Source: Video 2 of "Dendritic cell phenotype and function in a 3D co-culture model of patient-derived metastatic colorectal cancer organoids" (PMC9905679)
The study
The authors embed human dendritic cells, differentiated from blood monocytes of healthy donors, together with tumour organoids grown from colorectal cancer liver metastases in a 3D collagen type I gel, and examine the behaviour, phenotype and function of the dendritic cells.

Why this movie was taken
It is part of the live-imaging description of the co-culture. It shows immature dendritic cells (iDCs) with the patient organoid line called PDTO cystic, named for its cystic morphology; a companion movie uses the line called PDTO dense. Single greyscale transmitted-light panel, with no fluorescent marker visible. Cells and organoids were mixed at a 1:1 cell ratio. The methods give a 10x magnification for live imaging. The printed clock runs from 00:00:00 to 03:00:00, read as 3 h; with 181 frames this is about 1 min per frame. When in the 48 h culture filming began is not stated. No scale bar.

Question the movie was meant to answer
How do immature dendritic cells behave in the collagen gel in the presence of the tumour organoids over time?

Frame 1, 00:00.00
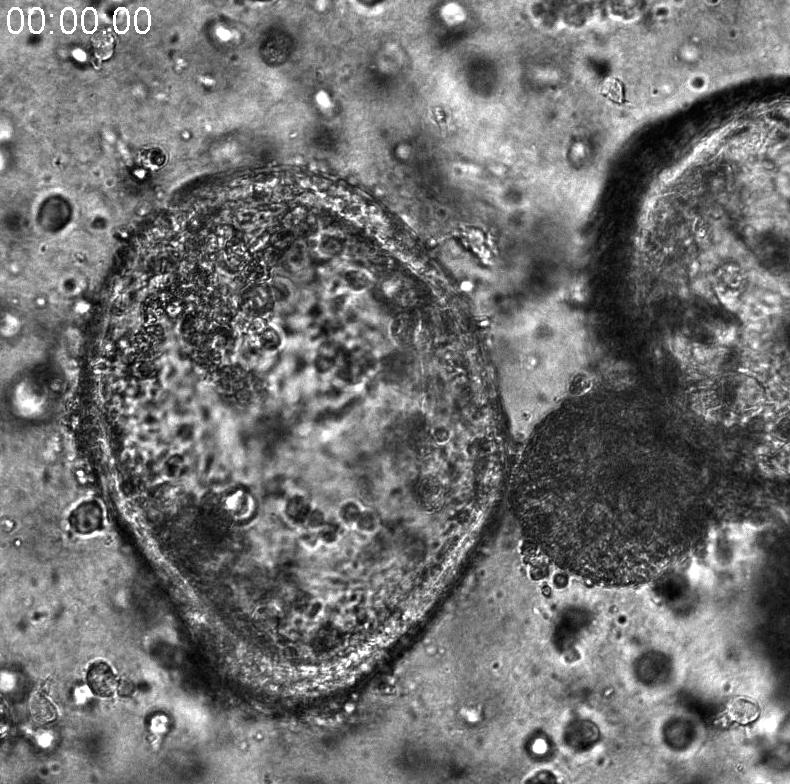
The tumour cells in this gel have built cystic organoids: colorectal carcinoma epithelium typically seals into a wall around a fluid-filled lumen into which dying cells and mucus are shed. The large central organoid fits this, with a thin, continuous rim enclosing rounded cells and granular debris. A second cyst lies beside it, and between them sits a compact, opaque body, probably a solid or collapsed organoid whose many cell layers scatter the light.

The single cells scattered through the collagen are presumably mostly immature dendritic cells, though without a marker some could be shed tumour cells or dead cells. In other work, human monocyte-derived immature dendritic cells crawl as rounded, amoeboid cells in porous fibrillar collagen, but become elongated and protrusive, with podosomes and matrix proteolysis, in dense gels; they can also infiltrate tumour spheroids (PMC5936769). The movie asks whether they patrol, reach the tumour epithelium, stay there or enter it.

At the start, the organoid walls look intact. Some single cells are round, while others are irregular, with ruffled or veil-like edges suggesting active protrusion. One irregular cell outside the central cyst's upper flank is already joined to the wall by a thin process. Others lie against the tumour surface: one round cell at the cyst's flank and a small cluster of rounded cells or fragments beneath the opaque body. Whether these are dendritic cells that arrived there or material shed by the tumour, one frame cannot say, nor can it show who is moving.

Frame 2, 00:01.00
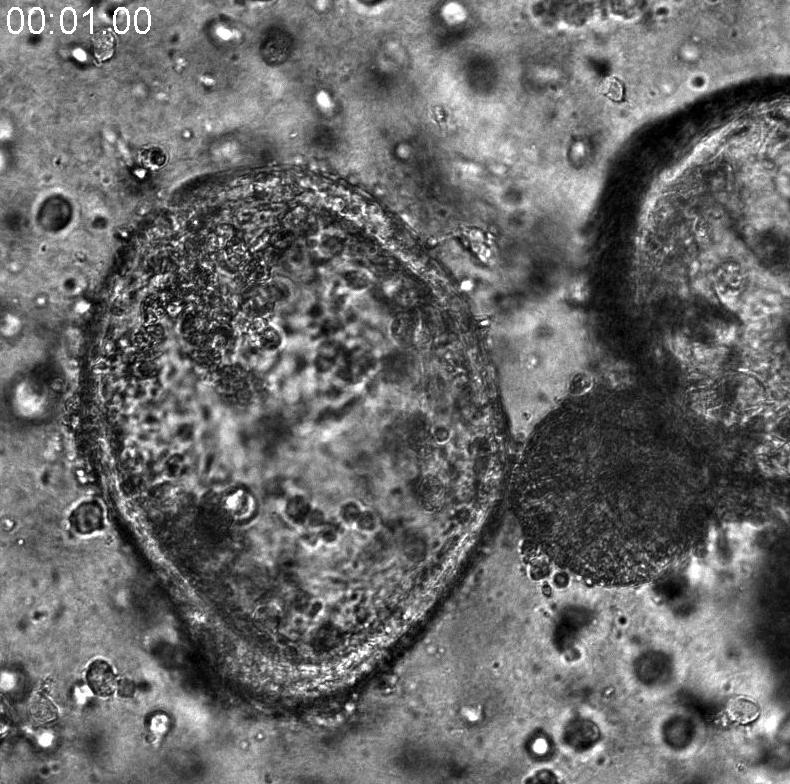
Over this minute no cell clearly travels, and the tumour structures and single cells alike keep their places. Sharpness and brightness drop slightly across the whole field, so most small changes in cell edges are no larger than those in empty gel and cannot be read as protrusion or retraction.

The irregular, granular cell just outside the upper flank of the central cyst keeps its thin process to the organoid wall. This is probably an actin-driven extension attached to the epithelium, as expected of an immature dendritic cell, though it could also be a trailing fibre; one interval cannot say whether the cell is probing the wall or leaving it. The angular cell in the gel near the second cyst keeps its fine pointed extension on the side facing that cyst.

The round cells, including the one at the cyst's flank and the cluster beneath the opaque body, also stay in place, so they are either resting, firmly attached or dead. The cyst walls stay intact.

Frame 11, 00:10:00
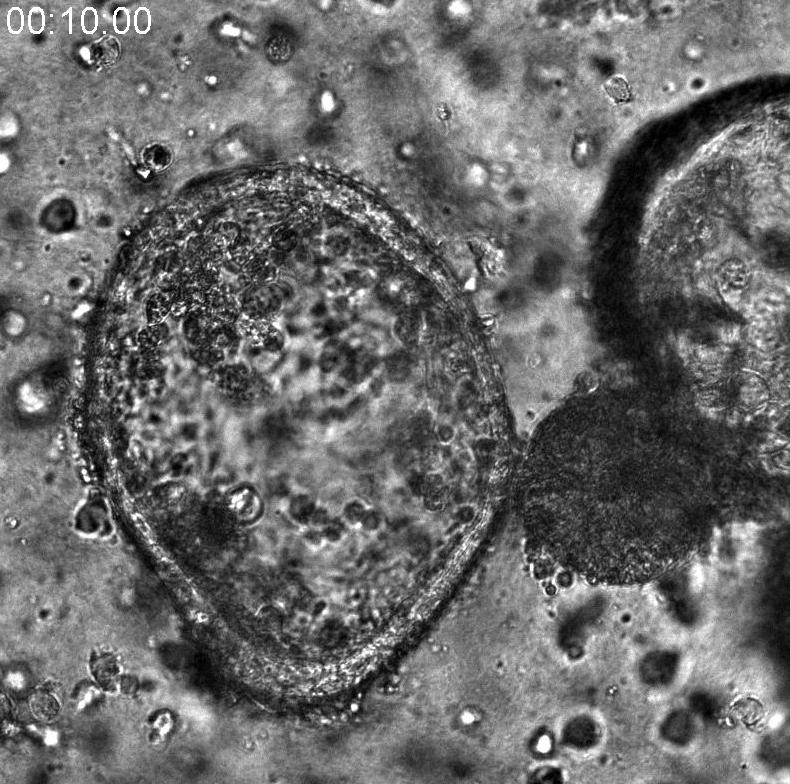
Several single cells are now reshaping without travelling far, which fits immature dendritic cells exploring the collagen around them with actin-driven protrusions. Beneath the opaque body, a cell lying out of focus stretches from a compact shape into an oblique, elongated one over these nine minutes, while a small round body stays at its lower end, perhaps a bleb, a captured particle or a neighbouring cell. Another blurred cell at the organoid's lower edge also lengthens away into the gel. In the gel below the central cyst, a formerly round cell has become irregular and ruffled.

The cell on the cyst's flank keeps its contact but loses its smooth round outline, budding a small lobe on the side next to the wall, so the earlier reading of it as resting or dead now looks less likely. The upper-flank cell stays tethered: its thin process to the wall persists, though fainter, while the body changes from a flat, slanted shape into a broader, ruffled one facing the gel. A lasting tether on one side with ruffling on the other suggests an attached cell that is still sampling. Many other round cells hold their places, and no cell visibly crosses the tumour walls.

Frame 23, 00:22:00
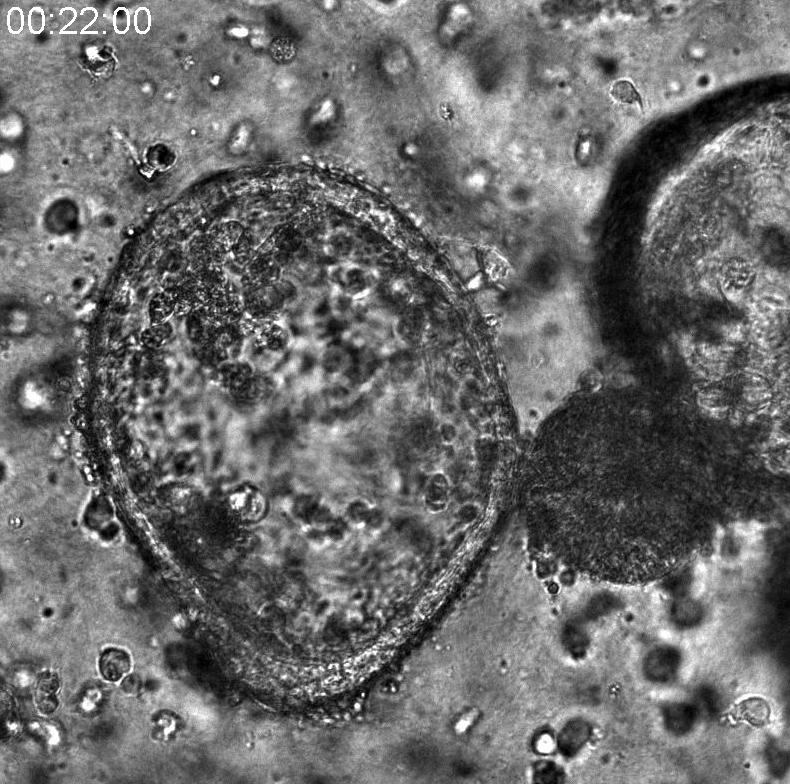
Immature dendritic cells keep probing the collagen, and their shape changes look reversible: cells extend and round up again within minutes, mostly without leaving their spot. The cell outside the upper flank of the central cyst now holds two thin tethers, the long process to the tumour wall and a shorter one to a bright body lying on it, and also points fine processes into the gel. The long tether has lasted from the start, so this looks like a stable attachment combined with probing. Near the second cyst, a compact cell has grown a pointed tail, while a ruffled cell in the gel beside the central cyst's lower end has rounded up with a smooth rim.

The flank cell changes most: its small wall-side bud enlarges, leaving a large lobe and a smaller one joined by a narrow waist. A cell forcing its contents through a narrow gap would look like this, as in amoeboid squeezing, though a cell starting to divide would too. Beneath the opaque body, the stretched cell also bends into two lobes joined by a narrower bridge, perhaps squeezing through the matrix, though two touching cells would look similar. Its neighbour rounds up and shifts slightly away from the tumour. Several blurred cells sharpen together, so focus has probably drifted slightly; a newly distinct body in the lumen is therefore not evidence of entry.

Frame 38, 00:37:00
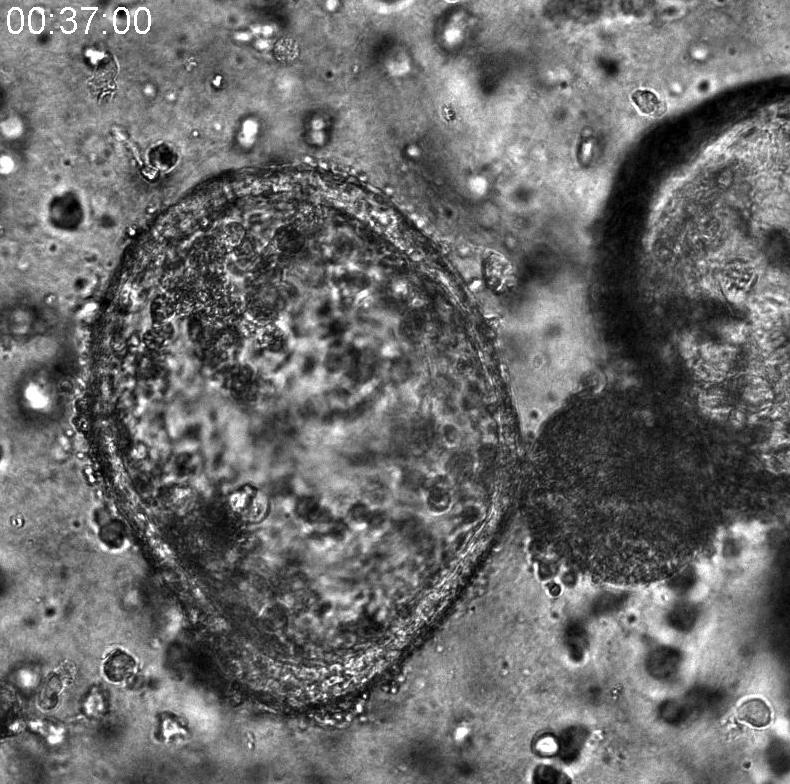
At least one presumed dendritic cell now turns probing into travel. The cell near the second cyst creeps a little over half its own length toward that cyst's wall, mostly in the second half of this interval, and loses its pointed process. The process lay on the side the cell then moved toward, so my earlier "tail" was more likely a leading protrusion. One short path cannot distinguish attraction to the tumour from random crawling.

The wall-bound flank cell passes its contents across its waist: the lower lobe swells as the upper one empties, with the two about equal near 00:28. This one-way transfer fits a single cell squeezing along the wall, and makes division, which would leave two bodies of similar size, less likely.

The cell at the upper flank of the central cyst becomes a more compact, ruffled oval but is still tied to the wall by its thin arc-like tether. Above the central cyst, a granular cell spreads away from the bright body it had been touching, its frayed front facing a round neighbour that already bears a thin strand. In the lower gel, another cell stretches obliquely with a ruffled end. Cells therefore act out of step, which suggests individual cytoskeletal control rather than gel deformation. The cyst walls remain intact.

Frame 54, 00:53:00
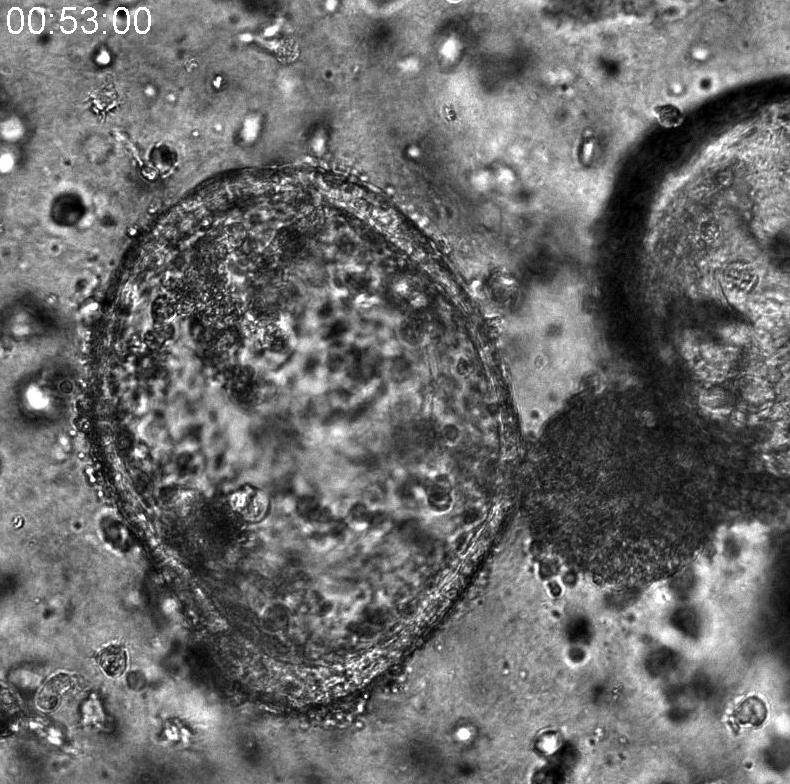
The presumed dendritic cell approaching the second cyst keeps its direction and reaches the outer edge of its wall. It barely moves at first, advances mainly over about eight minutes, then slows and lies over the rim as a compact body. This persistence makes purely random crawling somewhat less likely, but one cell cannot establish chemoattraction, and in projection it may lie above or below the wall rather than touching it.

A second cell is now travelling too. The granular cell above the central cyst moves clear of its bright companion with a spiky front, advancing about three quarters of a cell diameter toward the strand beside its round neighbour. At the central cyst's upper flank, the tethered cell loses its long process to the wall between about 00:40 and 00:47 and draws into a compact body, so an attachment kept since the start has been released.

Beneath the opaque body, the bilobed shape separates: the upper lobe creeps to the tumour's underside while the lower one stays with its small round body. My suggestion of one cell squeezing through the matrix now looks less likely than two cells that had been touching. The flank cell finishes transferring into its lower lobe and lies as one oval body against the wall. No cell visibly enters an organoid.

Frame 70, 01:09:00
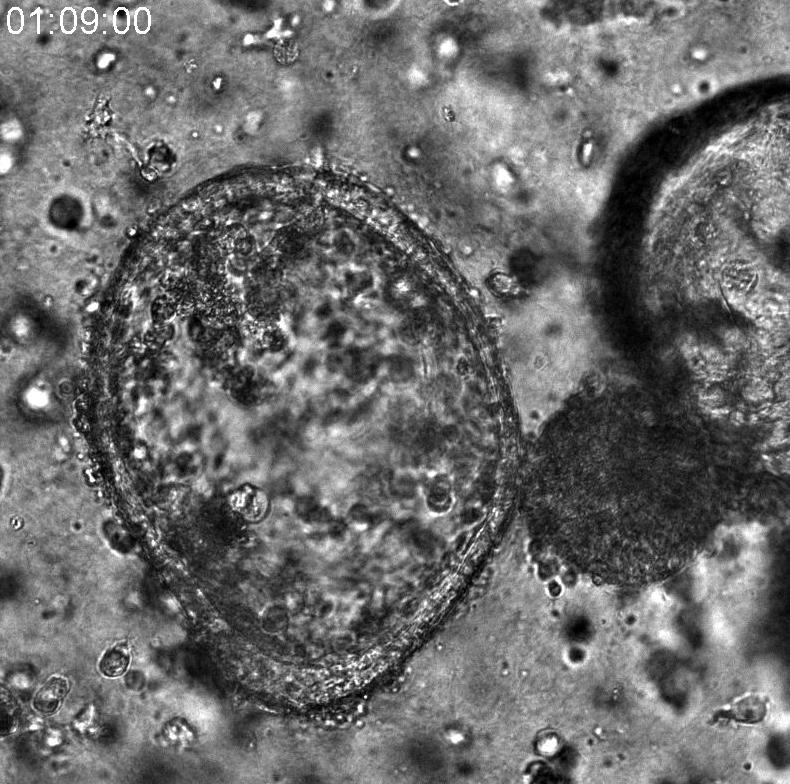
The presumed dendritic cell at the second cyst goes beyond pausing at the outer edge: it stays clear over the rim for about seven minutes, then sinks gradually into the dark wall, leaving only a faint trace by about 01:05. A neighbouring bright cell in the gel stays equally sharp, so the cell has probably moved, perhaps over or beneath the cyst. The strongly refracting wall would hide a cell in either position, so this is not evidence of entry into the epithelium.

The granular cell above the central cyst keeps crawling and its lower end meets the free tip of the thin strand beside a round neighbour. That strand was there from the start of the movie, so this cell has come to it and did not spin it; it could be the neighbour's own process, a fibre left by an earlier cell, or debris. Far from the tumour, a rounded cell in the lower gel sends out a broad, pointed protrusion, so probing does not require contact with an organoid. The upper-flank cell tightens into a small oval and a clear gap of gel opens between it and the wall, while the flank cell stays attached. The blurred cell beneath the opaque body merges with its outline. The visible cyst walls remain intact.

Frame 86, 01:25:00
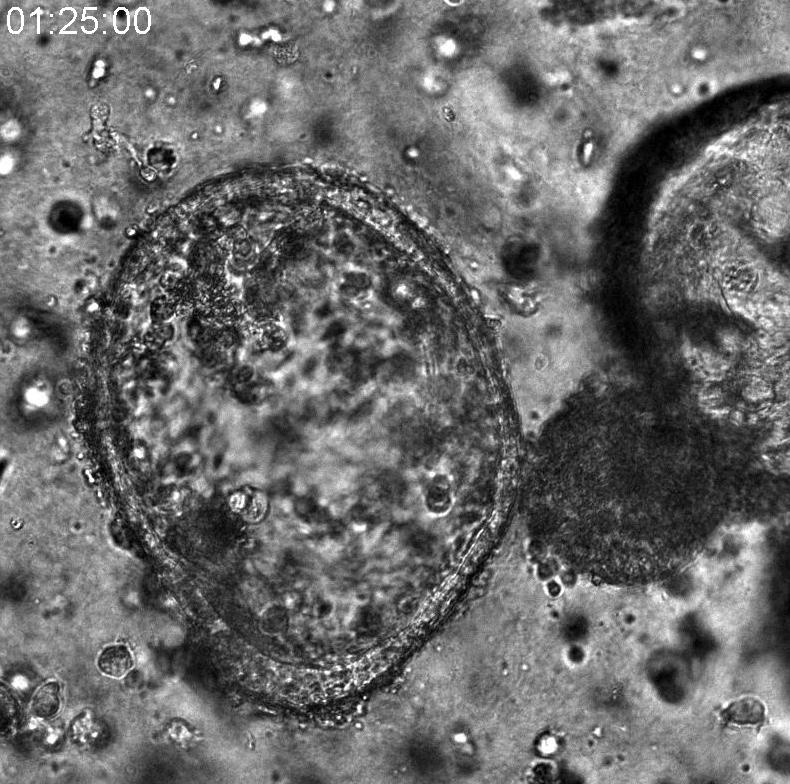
The upper-flank cell now leaves the central cyst, which suggests that a presumed dendritic cell's association with the tumour can be transient. It stays compact for about five minutes, lengthens, then creeps less than its own length into the gel between the two cysts. Nearby structures stay put, so this is probably actin-driven crawling rather than gel movement. It blurs and becomes irregular as it goes, perhaps tilting or changing depth. A dark, unfocused body lies beside it in projection and is probably another cell at a different depth. Losing its tether therefore preceded a departure here, although long pausing came between.

The cell above this cyst narrows and gains a rounded upper end while its lower end stays on the tip of its neighbour's strand. That favours a sustained contact with the strand, but overlap in depth remains possible. In the lower gel, the cell with the pointed protrusion pulls most of it back, and another rounds up with a finely ruffled rim. The flank cell lies flatter against the wall. The cell lost at the second cyst does not reappear.

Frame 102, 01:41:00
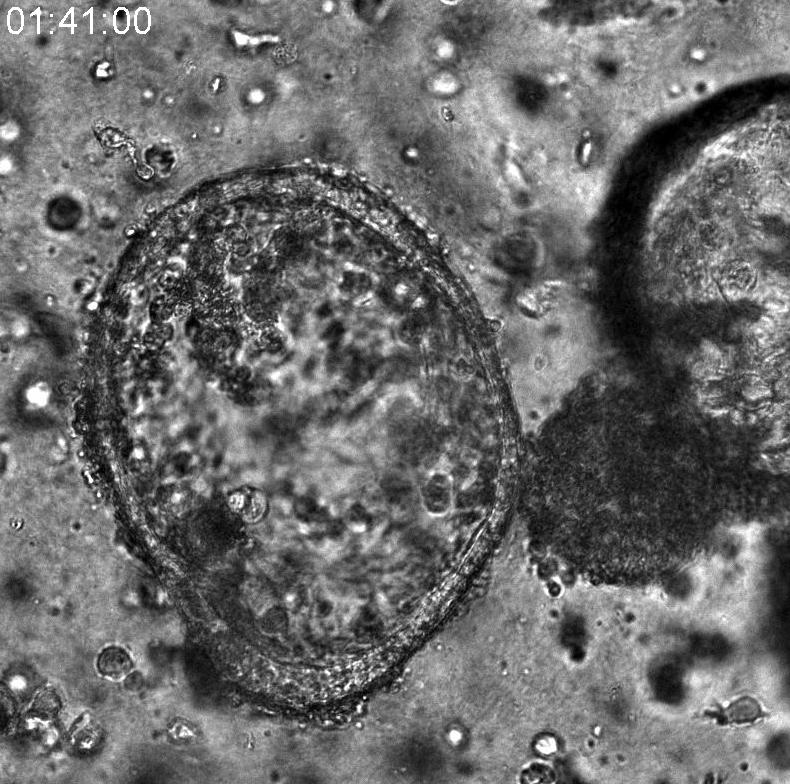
The presumed dendritic cell that left the central cyst slows and resumes probing, so departure did not commit it to steady migration. It shifts only slightly farther into the gel, pushes pointed processes away from that cyst about midway, then draws them in and broadens into a granular, ruffled body. Small movement toward the second cyst is too little to show attraction.

Above the central cyst, the granular cell pulls in its rounded upper end and flows onto the outer part of the strand, leaving only the stretch next to the round neighbour exposed, so the link looks shorter and thicker. With this it has covered about three cell diameters since the start, the longest path seen so far, and it ends at another cell's strand rather than at an organoid. Whether the strand guided or merely caught it is unknown.

At the central cyst's flank, the attached cell flattens from an oval into a thin dark crescent pressed along the wall. A small particle in the adjacent gel stays sharp, so focus alone does not explain this; spreading on the epithelium or slipping over or under the wall would both fit. In the lower gel, the previously retracted cell grows a spiky protrusion again, confirming repeated probing cycles. Dark, unfocused shapes over the second cyst also change, but their depth is unknown and they do not demonstrate entry.

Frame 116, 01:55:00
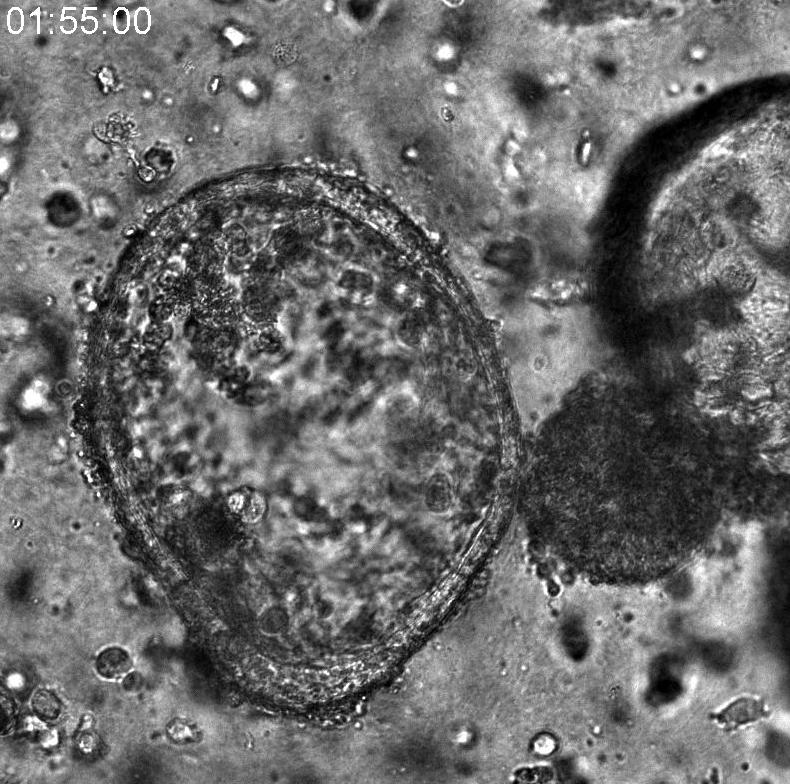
The presumed dendritic cell that left the central cyst now commits to a direction and bridges toward the second cyst. It compacts at first, then by about seven minutes stretches into a thin strand whose tip meets the dark rim; the granular body later gathers closer to that rim. This extend-then-follow sequence fits actin-driven protrusion with the rear drawn forward. Two cells have now approached this cyst, which hints at guidance but is too few to exclude chance, and contact remains uncertain in projection.

Over the second cyst, one dark unfocused body rounds up apart from its neighbour and the bar shortens into a blunt-ended shape. Such independent changes fit live cells, but their depth is unknown.

Above the central cyst, the granular cell spreads again and backs off the strand, so reaching its neighbour did not stop it. The outer half of the strand can no longer be made out, while the part next to the round neighbour stays, thin but distinct; the departing cell may have torn, displaced or taken up the rest. In the lower gel, the spiky cell becomes a spindle pointed at both ends, as if switching polarity. The flank cell remains no more than a thin dark bulge on the wall. The central cyst's wall stays intact.

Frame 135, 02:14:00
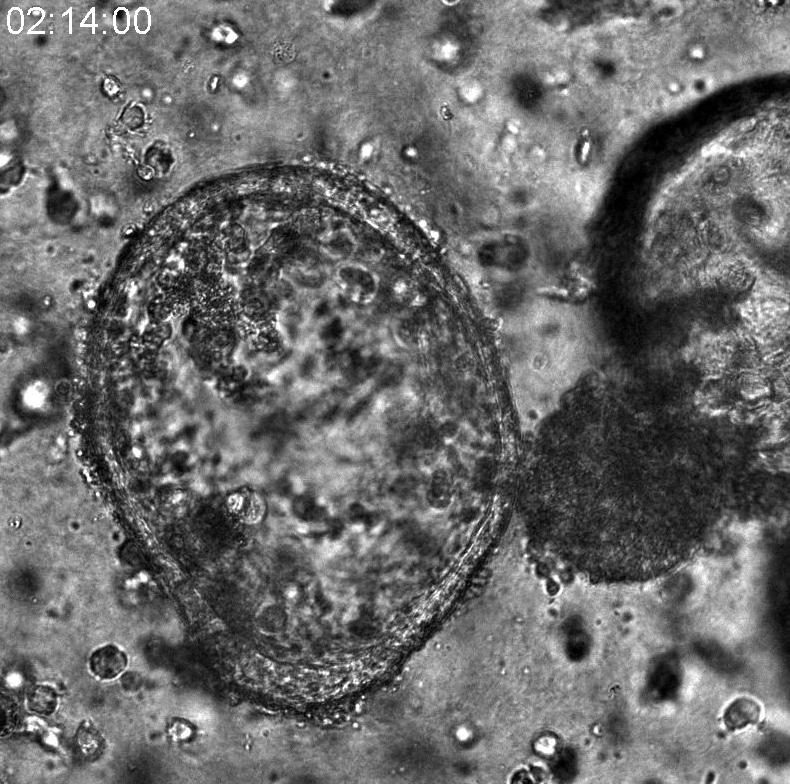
The presumed dendritic cell above the central cyst now turns back, drawing its body away from its round neighbour and toward the bright companion it left earlier. It stays spread until about 02:04, then the main body condenses into a smoother, rounded form and shifts less than its own length. The strand by the neighbour stays behind as a broken row of granules; because it was there before the cell came, it is not this cell's slow-detaching rear. The bright companion has also reshaped and crept toward it, so it too is probably a live cell.

In the lower gel, the two-pointed spindle retracts both ends and becomes a smooth round cell by about 02:08 without travelling. Its polarity was therefore brief and did not lead to migration, unlike the extend-then-follow sequence seen earlier. Left of the central cyst, a blurred, rounded cell grows a pointed process, so round shape alone does not mark a cell as inactive. On the central cyst's flank, a rounded dark body bulges out about half a cell diameter farther along from where the attached cell had flattened, probably the same cell rounding up again.

At the second cyst, the bridging cell gathers slightly closer to the rim, keeps a thin extension behind it and begins to spread sideways along the rim. No entry is visible.

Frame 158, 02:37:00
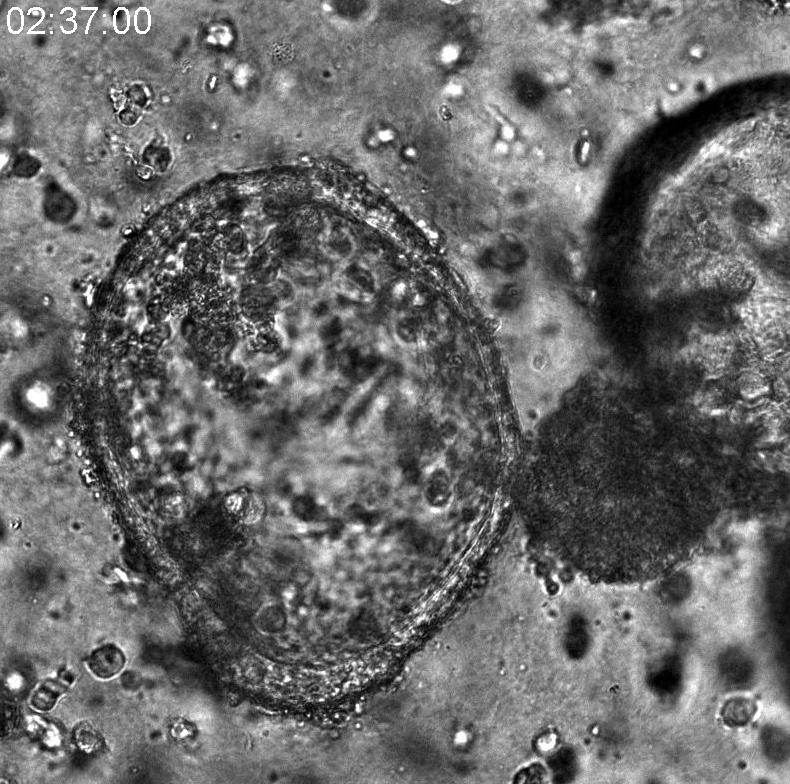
The presumed dendritic cell bridging to the second cyst spreads along its rim: granular material extends sideways over the rim's outer edge and by about 02:27 forms two separate bright bodies. Only one carries the thin extension, which shortens after roughly ten minutes; that body is fading by the end of the interval while the other stays. The cell may have flattened out of focus between two thick parts, or a second cell may have been lying against it. Crawling along, over or under the cyst all fit, and entry remains unproven. Where the first visitor vanished, a fine dark process pokes out of the rim from about 02:34, so that cell may still be there.

Above the central cyst, the granular cell pinches into two lobes and meets its bright companion, which sends a process toward it and closes the gap. These two cells had touched at the start, so both their separation and their reunion come from active movement. The beaded strand remains beside the round neighbour, now with no cell on it.

In the lower gel, one rounded cell stretches into a segmented shape pointing toward a round neighbour, while a blurred, elongated cell below the opaque body rounds up and shifts away from it. Movement is thus not uniformly toward tumour. The clustered bodies beneath the opaque body stay attached, and visible organoid walls remain intact.

